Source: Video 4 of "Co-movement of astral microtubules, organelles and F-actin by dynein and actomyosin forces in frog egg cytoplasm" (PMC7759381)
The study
The authors use cell-free, actin-intact interphase egg extract from Xenopus laevis, held between two passivated coverslips about 20 µm apart. Artificial microtubule organizing centers (beads coated with an activating anti-Aurora kinase A antibody) nucleate microtubule asters. The authors film how asters move and how other parts of the cytoplasm behave as they do.

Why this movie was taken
Most of their films use a 20x objective; this one looks at moving asters at higher resolution (60x, spinning disk confocal), around an interaction zone, the region where neighbouring asters meet. No inhibitor is mentioned. Microtubules are labeled with tubulin-Alexa Fluor 647, endoplasmic reticulum (ER) with the membrane dye DiI, and F-actin with Lifeact-GFP. Top row: microtubules (cyan), ER (red), F-actin (green). Bottom row, same field: microtubules (cyan) with ER (red); ER (red) with F-actin (green); microtubules (magenta) with F-actin (green). The printed clock runs from 0.0 to 6.0 min; what time zero refers to is not stated. Scale bar 30 µm.

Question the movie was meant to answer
At fine scale, how do microtubules, ER and F-actin each move and change, and how do their movements relate to one another?

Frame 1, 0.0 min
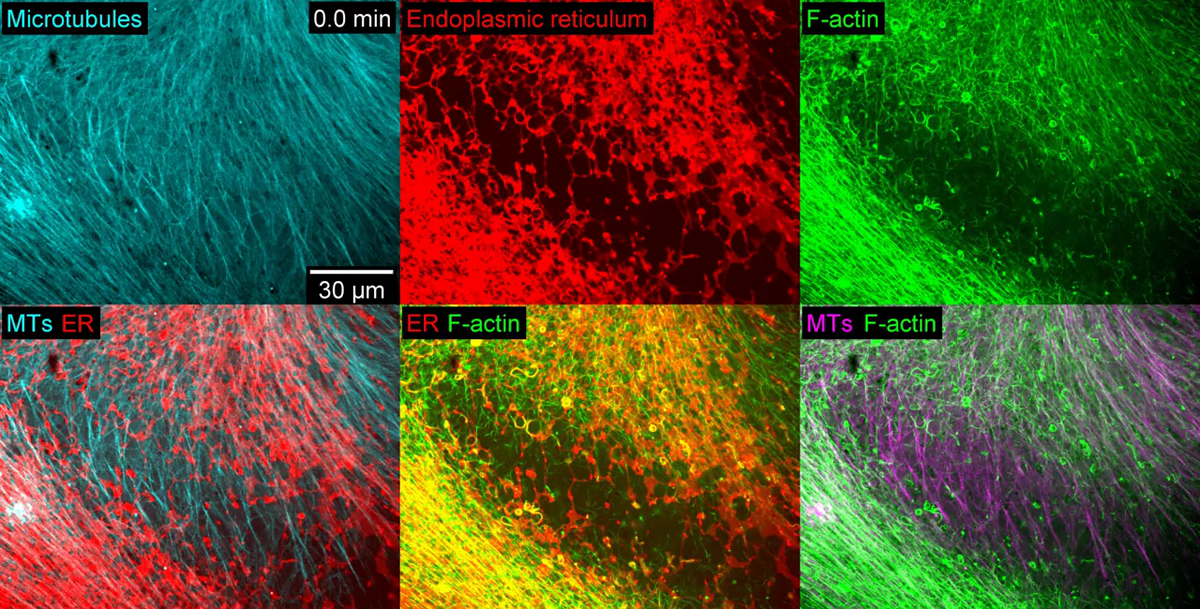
This is living egg cytoplasm without a cell: interphase Xenopus extract in which bead-bound Aurora A activity nucleates microtubule asters. In frog eggs, such asters grow by dynein-independent polymerization and nucleation, while dynein and actomyosin can pull on them and on organelles, helping separate centrosomes before cleavage. Where neighbouring asters meet, other work shows that the chromosomal passenger complex and kinesins such as Kif20A are recruited, marking the future furrow and locally reducing F-actin. The movie tests whether microtubules, ER and actin travel as one coupled material or slide past one another.

At time zero, two arrays already face each other: one focused at the left edge, probably on its bead, the other fanning from beyond the top. ER is packed densely in both, and in the lower-left aster F-actin forms long filaments or bundles aligned with microtubules. Between the arrays, microtubules persist, some as bundles, while ER thins to a sparse tubular network and F-actin to scattered short filaments and rings, some coinciding with DiI-labelled membrane. The interaction zone is thus depleted of ER and actin more than of microtubules. Local actin disassembly, or contraction and transport away from the zone, could each explain this; one frame cannot separate them.

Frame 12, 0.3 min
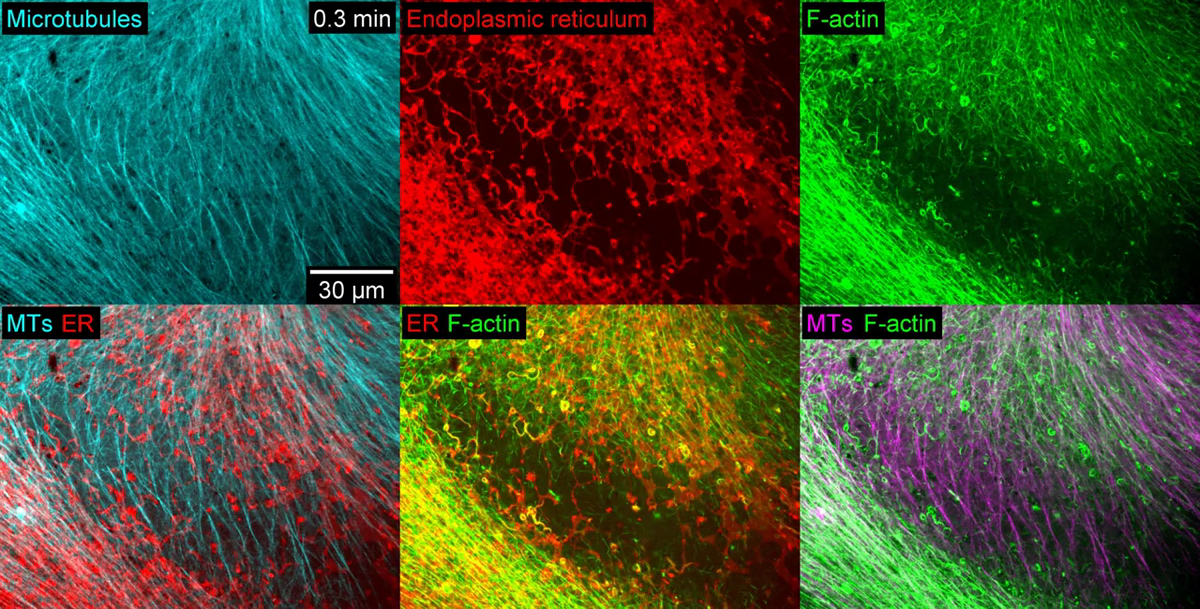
The cytoplasm is already flowing as one piece. Over these roughly 18 seconds microtubules, ER and F-actin all move by 1–2 µm, mostly at 4–6 µm/min and in the same local direction, inside the asters and in the interaction zone alike. The lower-left aster's probable bead moves about 1 µm with them, away from the upper array, and its ER and actin edges recede by a similar amount. A curled actin structure at that border shifts the same way. The upper array follows just as fast, so the zone is being carried along more than it is being opened, and its microtubules travel with it rather than staying behind. Such shared motion would fit networks linked into one gel, although flow dragging all three would look similar.

ER tubules in the gap remain partly connected: many polygons and junctions persist while individual strands shift or thin. The asters are not yet drawing apart, so tubule remodelling or motors probably explain this better than stretching across the zone. The ER also dims inside both asters, so bleaching or focus probably explains some of its apparent loss. Actin rings and curls change shape within seconds, several still coinciding with DiI, which suggests dynamic actin assembled on membranes.

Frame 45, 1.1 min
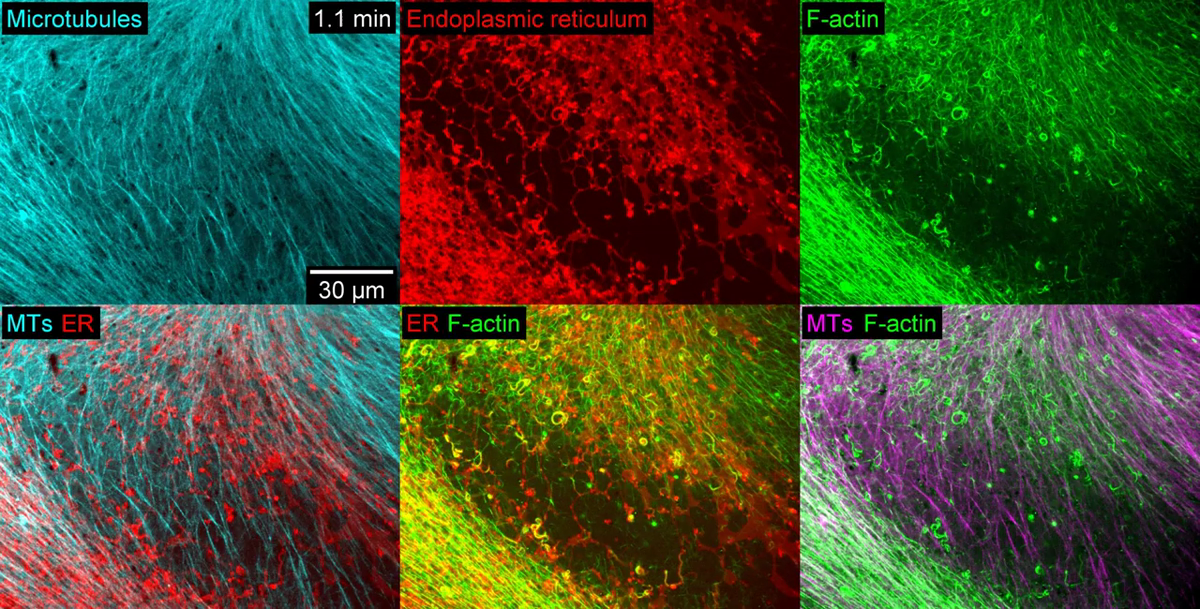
Microtubules, ER and F-actin keep moving together, in the interaction zone as well as inside the asters. Their local velocities usually agree to within about 1 µm/min, near the scatter of the measurement, while the cytoplasm flows at 4–6 µm/min. The lower-left aster's probable bead moves about 3 µm in these 48 seconds, and its dense actin edge recedes by 4–5 µm with the curled actin structure beside it. The upper array moves at least as fast toward that aster, so material on its flank comes about 3 µm closer to the bead. The two asters are therefore not yet separating; the whole field is being transported and slightly compressed, by pulling or contraction outside the view or by bulk flow.

ER tubules in the gap now form fewer, larger polygons with long thin strands. Junction loss or motor-driven remodelling fits better than stretching between departing asters; bleaching may add to the thinning. ER also thins along the outer flank of the upper array, leaving more microtubules bare. Gap actin dims only a little more than actin in the asters, so little local disassembly need be invoked.

One membrane-associated actin ring on the upper side opens from a compact spot to several micrometres as it is carried with the upper array toward the zone. The opening itself probably reflects local actin assembly or remodelling of its membrane.

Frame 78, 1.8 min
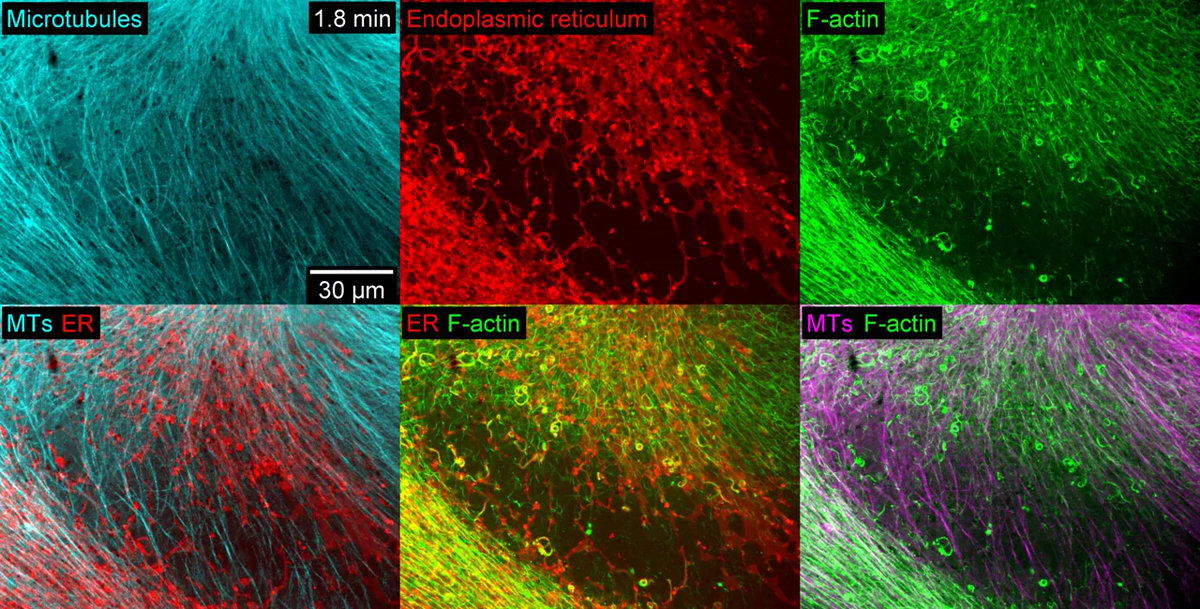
The field still moves as a coupled whole. In the interaction zone microtubules, ER and F-actin all flow at about 5.5–6 µm/min in nearly the same direction. The lower-left aster's probable bead moves about 3 µm in 46 seconds, its actin edge recedes by 3–4 µm, and the actin curl at its border is carried about 5 µm the same way. The upper array follows at about 4.5 µm/min, so its flank comes another 3–4 µm closer to the bead. The asters are thus still approaching slightly rather than parting, and the microtubules crossing the zone travel with the surrounding ER and actin.

Microtubule bundles in the gap now look longer and more bowed, probably bent by flow or compression, although growth and bundling could also reshape them. ER beside the upper array, previously more sheet-like farther along the zone from the bead, opens into rounded gaps between strands; tension or membrane remodelling could do this. Fine actin filaments keep thinning in the gap somewhat more than actin inside the asters, consistent with modest local disassembly during transport, beyond bleaching.

The large actin ring folds into a smaller double loop while drifting about 4 µm, as its surroundings do, and a neighbouring structure opens into a loop. Actin-coated membrane is therefore remodelled locally while the flow carries it.

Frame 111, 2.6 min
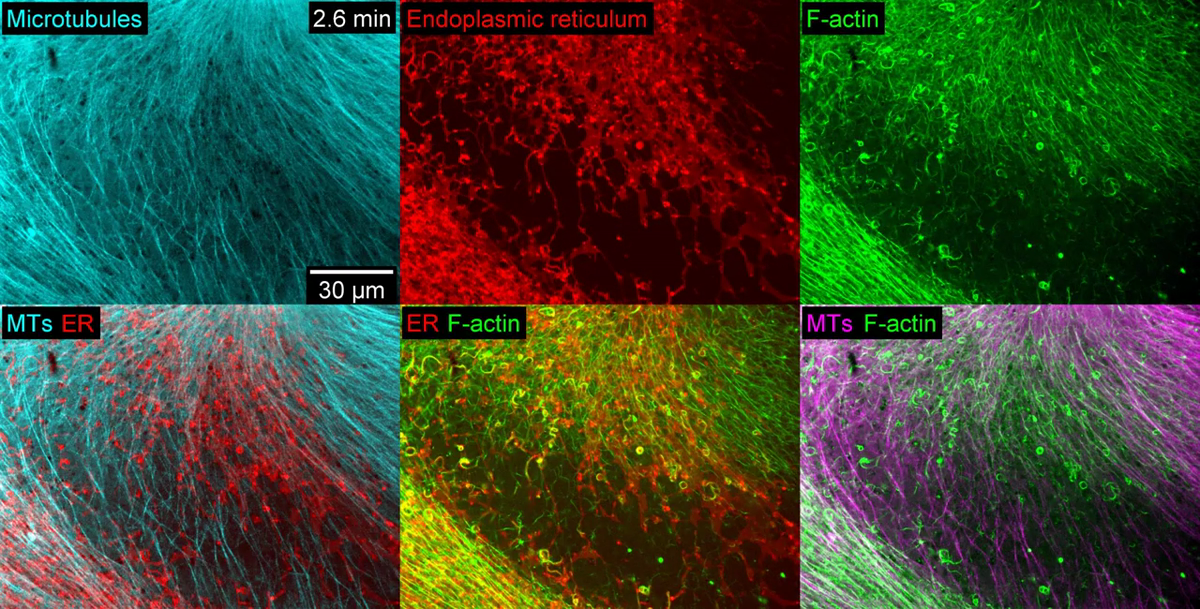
The motion changes character: the upper array slows from about 4.5 to 1.5–2 µm/min, while the lower-left aster keeps going. The aster's probable bead moves about 4 µm, near 5 µm/min, and its dense actin edge recedes by 2–3 µm. Bead and upper array therefore stop approaching each other. In the gap, ER and F-actin flow together at 3–4 µm/min; microtubules mostly match them, with less certainty near the aster border, where movement along their own length is hard to see. A graded flow within one coupled material would explain these differences without networks sliding past each other. The actin curl at the border drifts with its surroundings, and the space between it and the dense actin opens slightly.

The microtubules near the lower-left aster also lose order. A long, straight bundle frays by about 2.2 min into shorter, crossing or branching pieces, while a neighbouring bundle shifts little sideways. Severing, buckling, unbundling and new nucleation could each do this, so the array is remodelled while it is carried. ER polygons in the gap give way to long strands hanging from the upper network, probably as junctions part or rearrange.

In the upper array, large actin rings shrink or reshape and a corkscrew-like coil appears on DiI-positive membrane, probably a tubule twisted or buckled by its actin coat.

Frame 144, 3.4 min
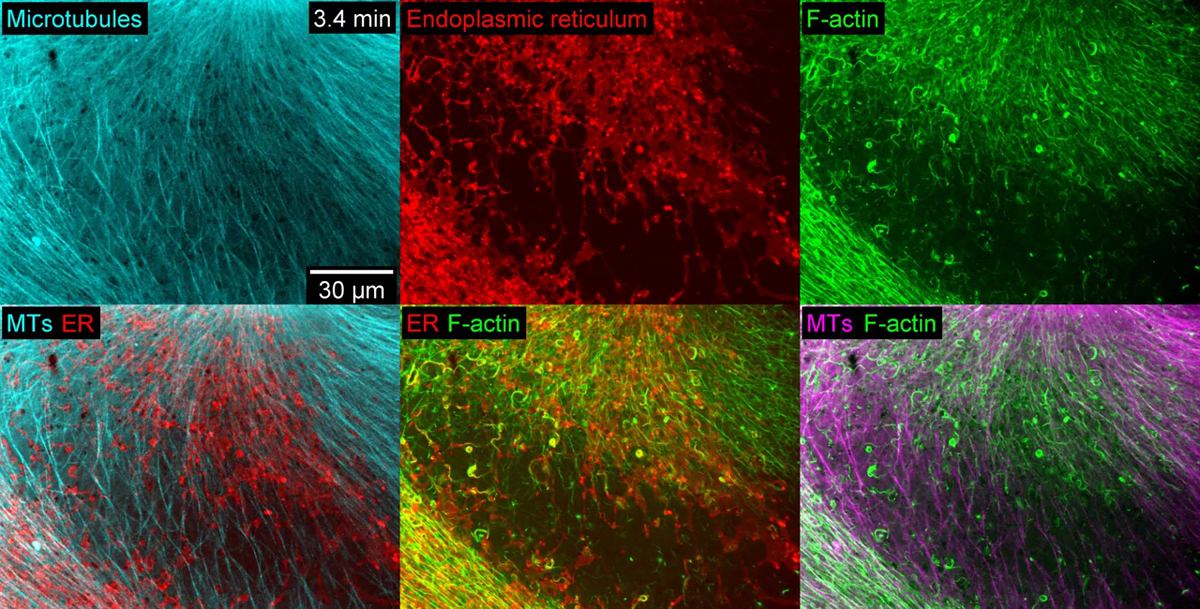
The lower-left aster now moves while the upper array nearly stops. Its probable bead shifts another 3–4 µm, near 5 µm/min, its bundled actin edge recedes by 4–5 µm, and the upper array creeps at less than 1 µm/min. Gap material flows at an intermediate 2.5–3 µm/min in all three networks, so the coupled cytoplasm is beginning to stretch near the aster's border. ER loosens there and leaves tubules and sheet-like patches outside the dense actin. Stretching of shared material, together with loss of both actin and ER from the border, would explain this; the border fades about equally in the two networks, and more than the aster interior does.

ER on the left flank of the upper array opens into larger polygons with straighter tubules, consistent with tension. In the gap more polygons give way to long strands. Microtubules still span it, with several bundles persisting while the crossing pieces near the lower-left aster become less prominent, so turnover or realignment continues within the moving network.

The actin-coated coil persists for about half a minute, then loses its regular turns nearly in place in the slowing upper array. Nearby, a compact actin spot on DiI-positive membrane opens into a curl, probably through local actin assembly and membrane bending.

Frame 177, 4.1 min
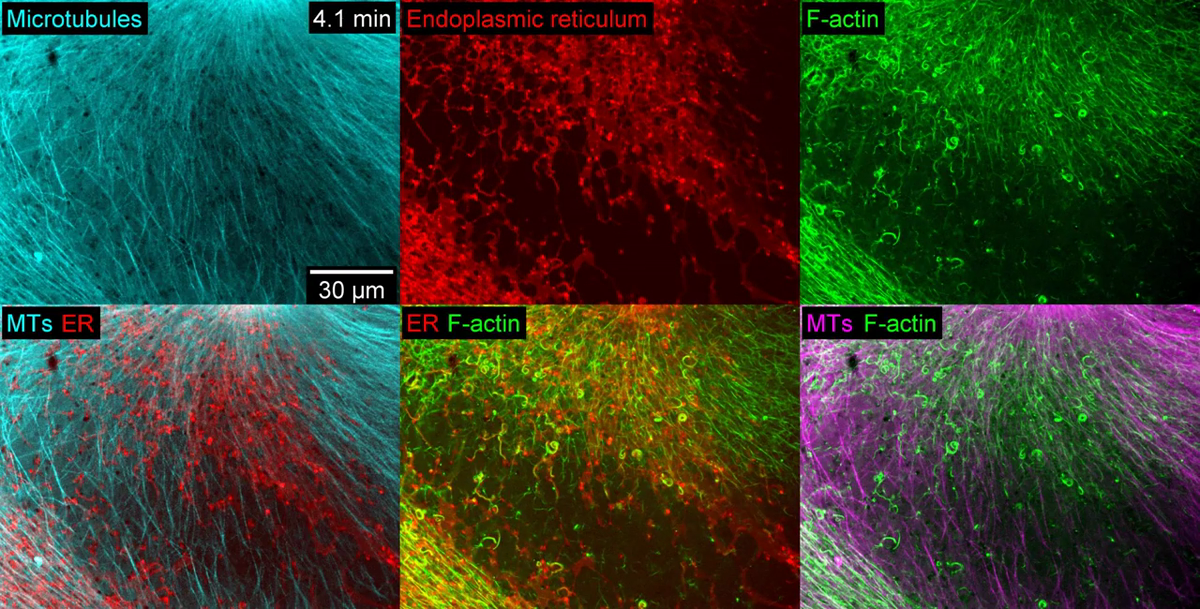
The lower-left aster speeds up and begins to separate from the upper array. Its probable bead moves nearly 6 µm in 46 seconds, about 7.5 µm/min compared with 5 µm/min in the previous interval, and the actin edge recedes by 4–6 µm. The upper array moves at only about 2 µm/min, so the bead and its flank part by roughly 2–3 µm. Across the aster's border, ER and F-actin move together at 5–6 µm/min and microtubules nearly as fast, while all three networks flow at 2–3 µm/min farther out in the zone. The velocity step lies between the aster and the zone rather than between networks. ER opens into strands and gaps inside its former dense edge, as expected if this border is being stretched, though loss of membrane or focus could add.

In the upper array, fine actin becomes more clearly aligned with the radial microtubules, perhaps through pulling along them or loss of unaligned filaments. In the gap, some long ER strands disappear or shorten into branched remnants, while sheet-like ER farther along the zone keeps rounded openings. Junction loss and tension-driven retraction would fit, although strands could also leave focus. Microtubules still cross this region, with some neighbouring bundles converging into a V.

A curled actin structure opens into a broad arc and falls behind the retreating actin edge. Another compact curl spreads into an irregular cluster, showing local remodelling within the slower zone material.

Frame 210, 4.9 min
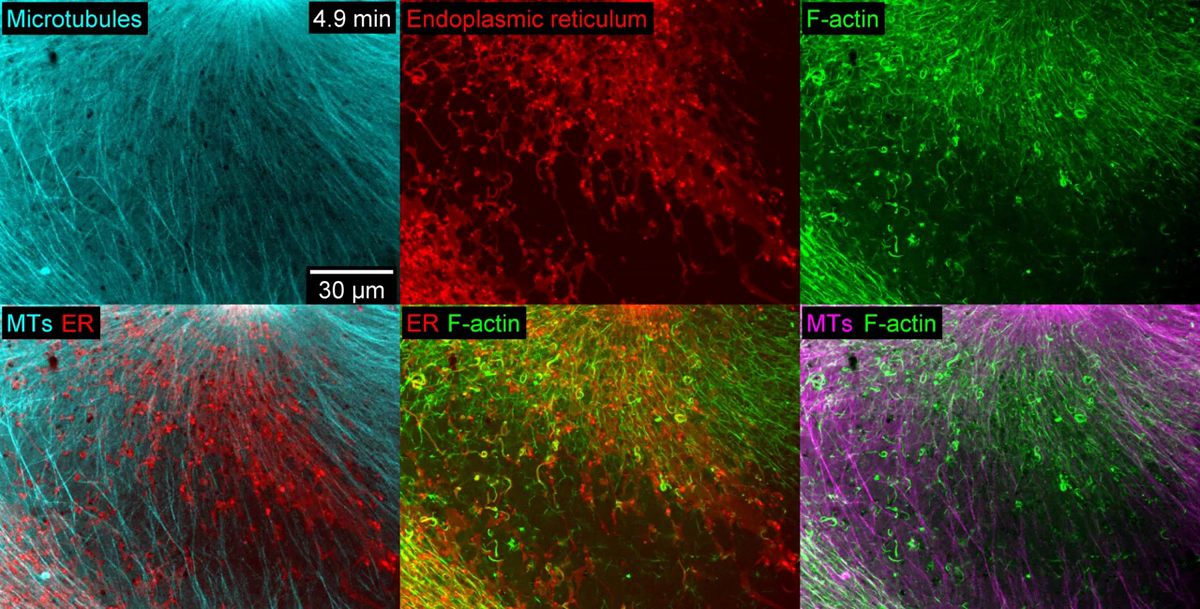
The lower-left aster continues to separate as one body. Its probable bead moves almost 6 µm away from the upper array, keeping about 7.5 µm/min through the interval, and the bundled actin edge recedes by 2.5–4.5 µm with it. The upper array creeps at about 0.5 µm/min, so bead and array part by about 1 µm on average, and more where they face each other directly. Microtubules, ER and F-actin in the zone drift together at nearly 3 µm/min. Part of this flow runs along the zone, inward from its flank beside the bead and slowing farther in. In cycling frog-egg extract, similar inward flow along the midplane accompanies aster separation and was explained as the fluid compensating for outward flow (PMC13640693); that probably applies here.

ER keeps loosening behind the actin edge, leaving isolated strands and patches. From the upper array, long ER tubules still hang into the gap, where fewer polygons remain, as expected if junctions part under tension.

Microtubules still span the gap. Near the lower-left aster a few bundles become straighter, longer and more prominent, probably by zippering or crosslinking, although tension or entry into focus could contribute.

An actin arc by the aster border refolds into a short, upright piece with a foot while drifting with the zone, again showing local remodelling within moving cytoplasm.

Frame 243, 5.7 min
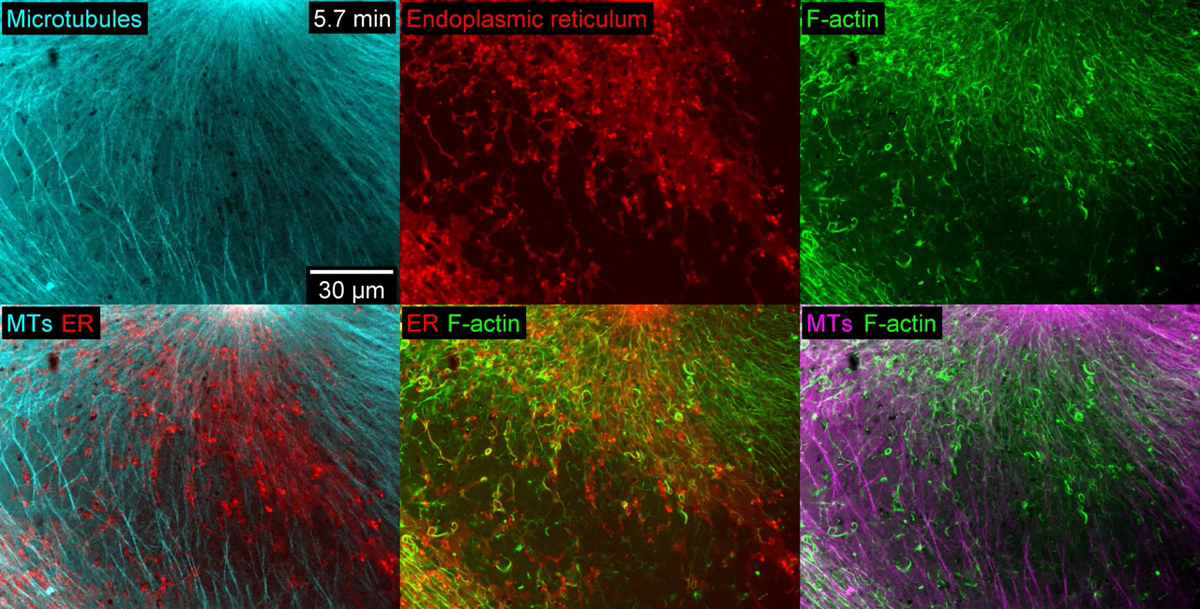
The lower-left aster keeps moving away from an almost stationary upper array. Its probable bead shifts by nearly 6 µm at about 7.5 µm/min, and bead and array part by roughly 2–3 µm. At the aster's border, dense ER and F-actin move at similar speeds, mostly 5–6 µm/min; farther out, ER, actin and microtubules all move more slowly, at about 3 µm/min. Motion of microtubules along their own bundles is hard to resolve there, so slip in that direction remains possible. Dynein or actomyosin pulling, or surrounding flow, could carry all three.

ER becomes sheet-like, with smooth patches and rounded gaps at this border, while branched strands remain outside the actin. Because the two networks move alike locally, stretching and sheet–tubule remodelling, with thinning of actin around the membrane, explain this better than ER slipping back. On the upper array's side, some long strands disappear from the gap, while one actin-associated ER tubule on its left flank persists.

Microtubules still cross the zone. Two long bundles near the lower-left aster persist and shift with the flow, while shorter, steeper pieces come to cross them; branching nucleation, sliding or partial unbundling could explain this. Small actin curls keep changing shape: the upright piece stays visible and bends into an open hook.

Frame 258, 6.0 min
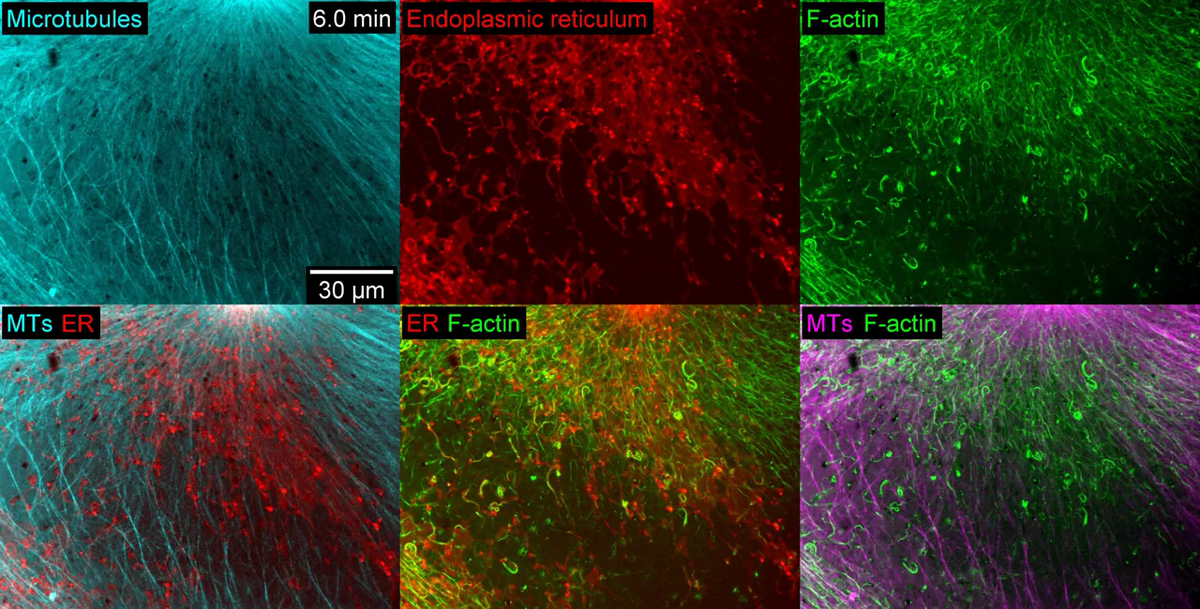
Over these last 18 seconds or so, the lower-left aster keeps moving away from the upper array. Its probable bead shifts by about another 2.4 µm, close to 7 µm/min, and the bundled F-actin moves with it. The upper array is nearly still, drifting at about 1 µm/min, so the pull or flow acting on the lower-left aster continues to the end of the movie. In the zone all three networks flow together at roughly 4 µm/min, mostly along the zone, inward from its flank beside the bead.

The aster's ER leaves sheet-like patches with rounded gaps outside the actin bundles, in the stretched border between fast aster and slower zone. Microtubules still cross the zone, and the oblique crossing pieces near this aster become less distinct among steeper bundles, probably through realignment or unbundling.

In the gap, an open actin arc folds into a narrow loop nearly in place, while a coiled actin structure persists in the upper array, so local remodelling continues. Overall, microtubules, ER and actin travel together, and speed varies mainly with place: fast in the aster, slower across the zone. This fits one deformable, coupled material rather than separate networks. Identifying the force would require inhibiting dynein or actomyosin.

